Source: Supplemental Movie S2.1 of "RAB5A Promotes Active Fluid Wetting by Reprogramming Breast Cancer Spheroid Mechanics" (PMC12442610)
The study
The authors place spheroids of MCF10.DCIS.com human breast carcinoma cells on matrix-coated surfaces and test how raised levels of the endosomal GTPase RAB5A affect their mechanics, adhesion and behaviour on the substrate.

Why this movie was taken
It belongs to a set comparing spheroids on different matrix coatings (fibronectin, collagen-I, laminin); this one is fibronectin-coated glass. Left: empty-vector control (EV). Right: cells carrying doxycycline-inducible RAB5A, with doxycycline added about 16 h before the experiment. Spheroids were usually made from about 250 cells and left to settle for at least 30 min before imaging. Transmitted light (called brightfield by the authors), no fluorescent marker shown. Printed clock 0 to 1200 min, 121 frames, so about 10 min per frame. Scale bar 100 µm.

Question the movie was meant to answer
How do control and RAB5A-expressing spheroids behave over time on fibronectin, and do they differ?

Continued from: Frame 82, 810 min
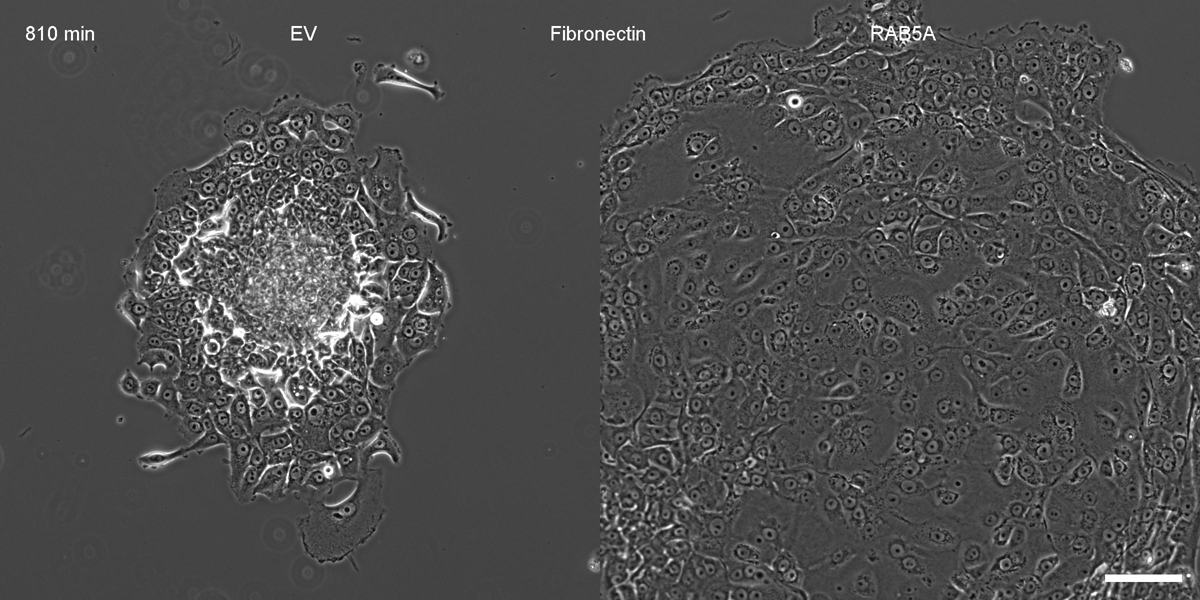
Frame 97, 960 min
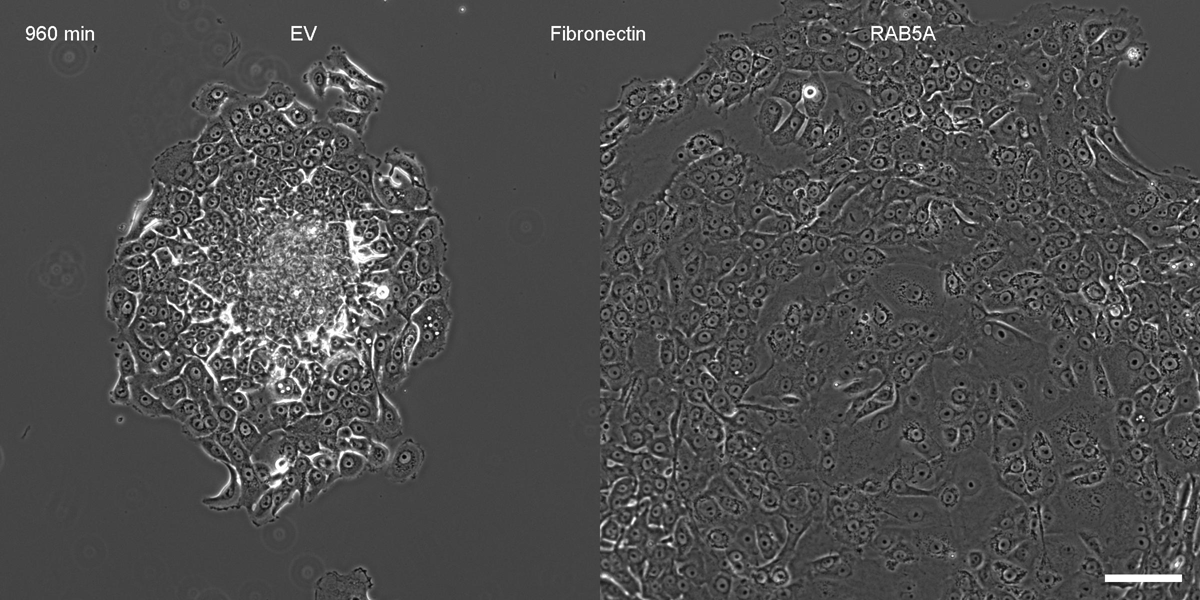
The control aggregate is still spreading from its core, while its rim repeatedly tears and partly heals. Its sheet lengthens from about 515 to 570 µm, and the core's bright borders break up as nucleated cells become visible closer to it, although its granular centre remains multilayered. The large cell below the lower lobe detaches by 840 min and crawls away as a crescent with a smooth, concave rear, as expected for a broad actin-driven front and contractile back. The stalked lower-left cell instead shortens, rounds and rejoins the margin by about 880–910 min. At the top, a widening gap reduces its bridge to a fine thread by 910 min; a few rim cells then gather with the escaped spindle cell, beside a rounded cell that may have divided.

The RAB5A sheet almost stops expanding where it can be seen. Its front gains about 10 µm or less along the upper left, though more than 30 µm at the upper-right corner, above a taut, concave edge. The outward drift of interior cells fades to nearly nothing by about 900 min. Nuclei now crowd the left and upper interior, but large, flat cells occupy a sparse lower-central area. Continued cell rearrangement, perhaps with proliferation, therefore fits better than uninterrupted interior thinning.

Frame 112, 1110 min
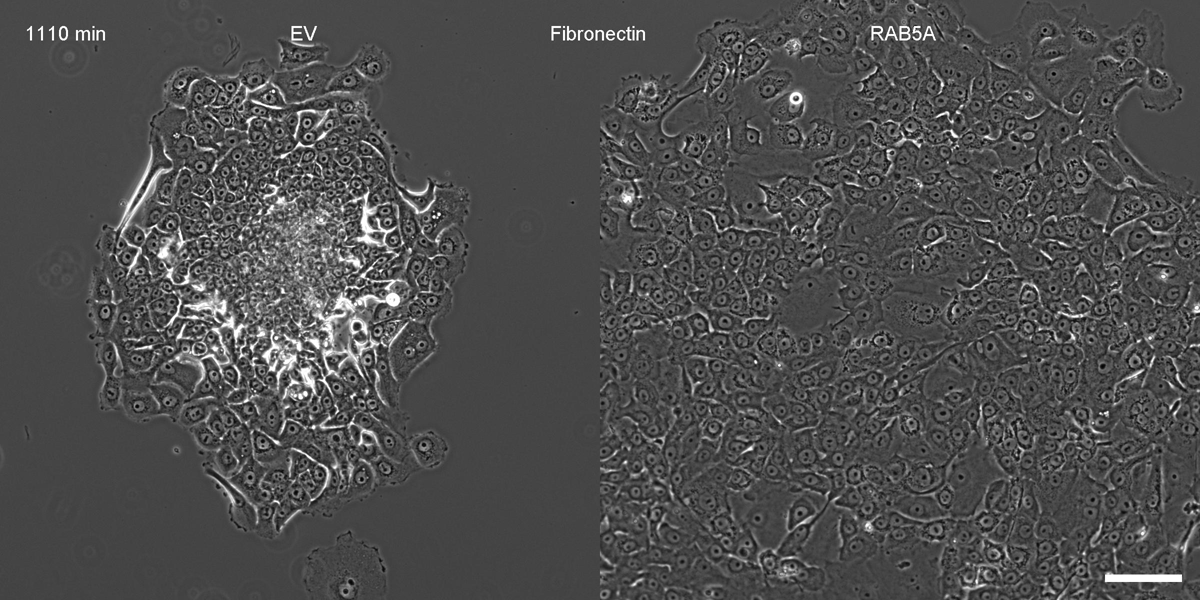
The RAB5A sheet is now evening out its cell density rather than expanding. By 1110 min, nucleated cells occupy much of the sparse lower-central area. The visible tissue has reversed to a weak net inward drift, up to about 0.2 µm/min away from the centre, so inflow from denser regions contributes, though division may add cells too. At the upper left, a smooth oval gap opens in a very flat stretch around 1000 min, is largest near 1060 and has closed by about 1100; a tear there is repaired within about 100 min. A second gap opens nearer the rim from about 1040 min and remains at 1110, held off from the free space by a narrowing strand. Cells at the upper-right forward corner spread broad lamellae, though the concave edge beneath them persists.

The control keeps emptying its core. Its base widens from about 440 to 490 µm, and the granular centre becomes fainter, while refractile folds persist mainly below it. At the upper-right rim, a strand breaks around 1010 min, and at the upper left a taut edge lengthens by roughly half. Cohesion can recover, however: the cells that had gathered above the sheet rejoin its rim. A separated cell below, probably the earlier crescent, extends a broad lamella back towards the sheet, suggesting its polarity has reversed.

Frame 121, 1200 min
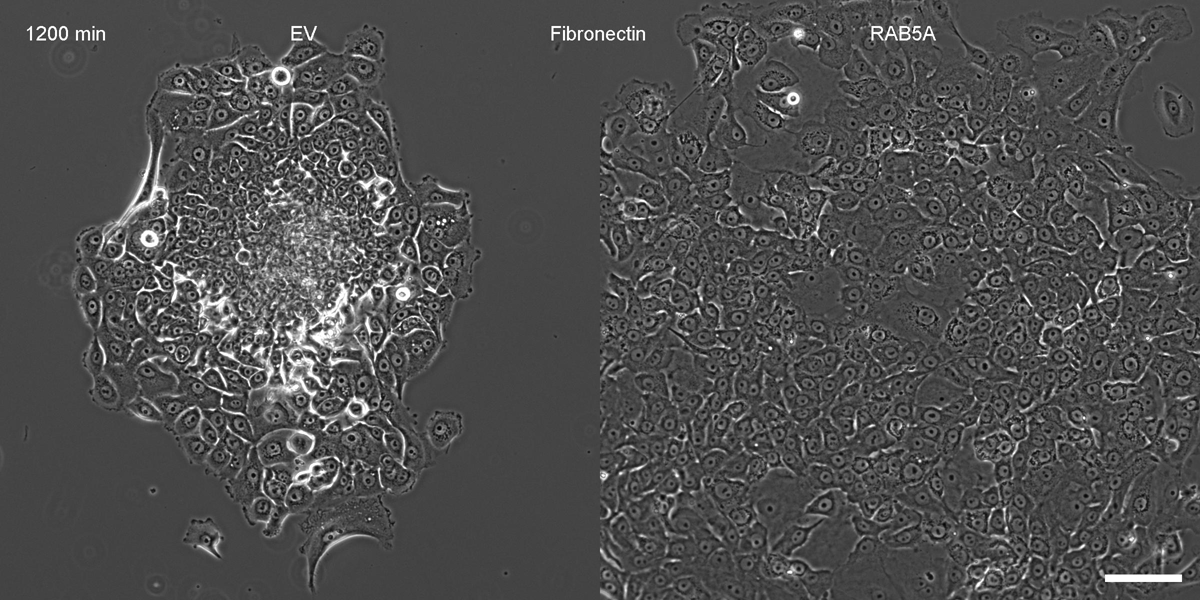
The control is still spreading at the end of the movie as its core empties: its base widens from about 490 to 530 µm, the refractile folds flanking the granular centre thin, and nucleated cells come into view nearer to it. Several base cells round up, including one in the lower lobe that may yield a pair, so division may add some cells. At the lower tip a rim cell bends into a crescent by 1160 min and detaches by 1190. The separated larger cell meanwhile turns its broad lamella to the lobe, reaching it by the end, and its concave rear away, which strengthens the polarity-reversal reading.

The RAB5A sheet mostly rearranges, keeping sparse lower patches. At the upper left, the strand outside the remaining gap thins to a thread, so that stretch of rim has given way. A nucleated cell leaves its upper-right corner by 1160 min, so its edge is not wholly cohesive either.

Overall, both aggregates wet the fibronectin, RAB5A far sooner. Greater tissue fluidity or faster adhesion turnover could explain this, but behaviour alone cannot separate them. Attachment time may have contributed, but the control's early collar makes it a poor sole explanation.

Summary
A carcinoma spheroid spreads when integrin adhesion and lamellipodial traction overcome cell-cell cohesion and aggregate tension, letting stored cells join a basal sheet. Both spheroids began as compact balls about 150 µm across. By 70 min the control had a continuous collar, while RAB5A cells extended broad fans, some on stalks. Between 120 and 150 min the RAB5A flanks stopped refracting strongly, suggesting that the dome was flattening. Its sheet, bordered by elongated marginal cells, reached about 360 µm at 200 min and 570 µm at 390 min, then outgrew the field. The interior flowed outward with the edge; most new area opened in the inner half, where stored cells probably entered the basal layer. Outward flow faded by about 900 min. The sparse interior then refilled by 1200 min, while one local tear closed and another opened onto the rim.

The control spread slowly from a persistent multilayered core. From about 390 min its flanks loosened and nucleated cells increasingly surrounded the core, while its rim tore, healed and released cells. Its base reached about 365 µm wide at 390 min and 530 µm at 1200 min. Integrins, actin and tension were inferred, not imaged.

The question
Both spheroids spread on fibronectin, but the RAB5A one did so far faster: compare 150, 390 and 1200 min. Footprint grew at a nearly steady 0.2 × 10³ µm²/min in the control throughout, against about 0.8 × 10³ for RAB5A until it left the field, and RAB5A passed the control's final area at about 320 min. Later attachment alone explains this poorly: the control already had a basal collar at 0 min, and its rate never caught up. Edge cohesion did not differ simply, since both lost cells.

The movie answers partly. The behavioural difference is clear, and the companion brightfield pair (Movie S1.1) repeats it: at 390 min, RAB5A is about 560 µm wide against 220 µm for the control. A side-view reconstruction (S1.4) shows the RAB5A dome flattening by 300–420 min while the control stays tall. But RAB5A was not visualised, doxycycline treatment of the control is not stated, and fluidity, adhesion turnover and contractility cannot be separated here.

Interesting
1. Early RAB5A fans stretched away, and by 390 min some had separated without clear nuclei; one then split in two. They may be motile cytoplasmic fragments pulled off by traction. Moderately sure; membrane and nuclear labels would test it, with counts across many spheroids of each type.

2. Elongated cells encircled the RAB5A sheet at 150 and 390 min, moved outward with it, and later formed concave arcs. A yielding supracellular actomyosin cable might shape the edge, or expansion may simply stretch rim cells. The companion actin movie (S4.1) shows bright actin running along the rim of both kinds of spheroid, which makes a cable plausible but does not show its tension; image phospho-myosin, cut the rim by laser and measure recoil.

3. The RAB5A interior was sparse at 810 min but more crowded by 1200 min. The sheet may overshoot, then restore density: after 960 min visible cells drifted weakly inward, so inflow probably contributes, and stretch-promoted division may add to it. The density change is fairly sure, the division is not, and the field cuts off much of the sheet. Wider imaging with nuclear tracking and a cell-cycle reporter, with and without a division blocker, would separate these.

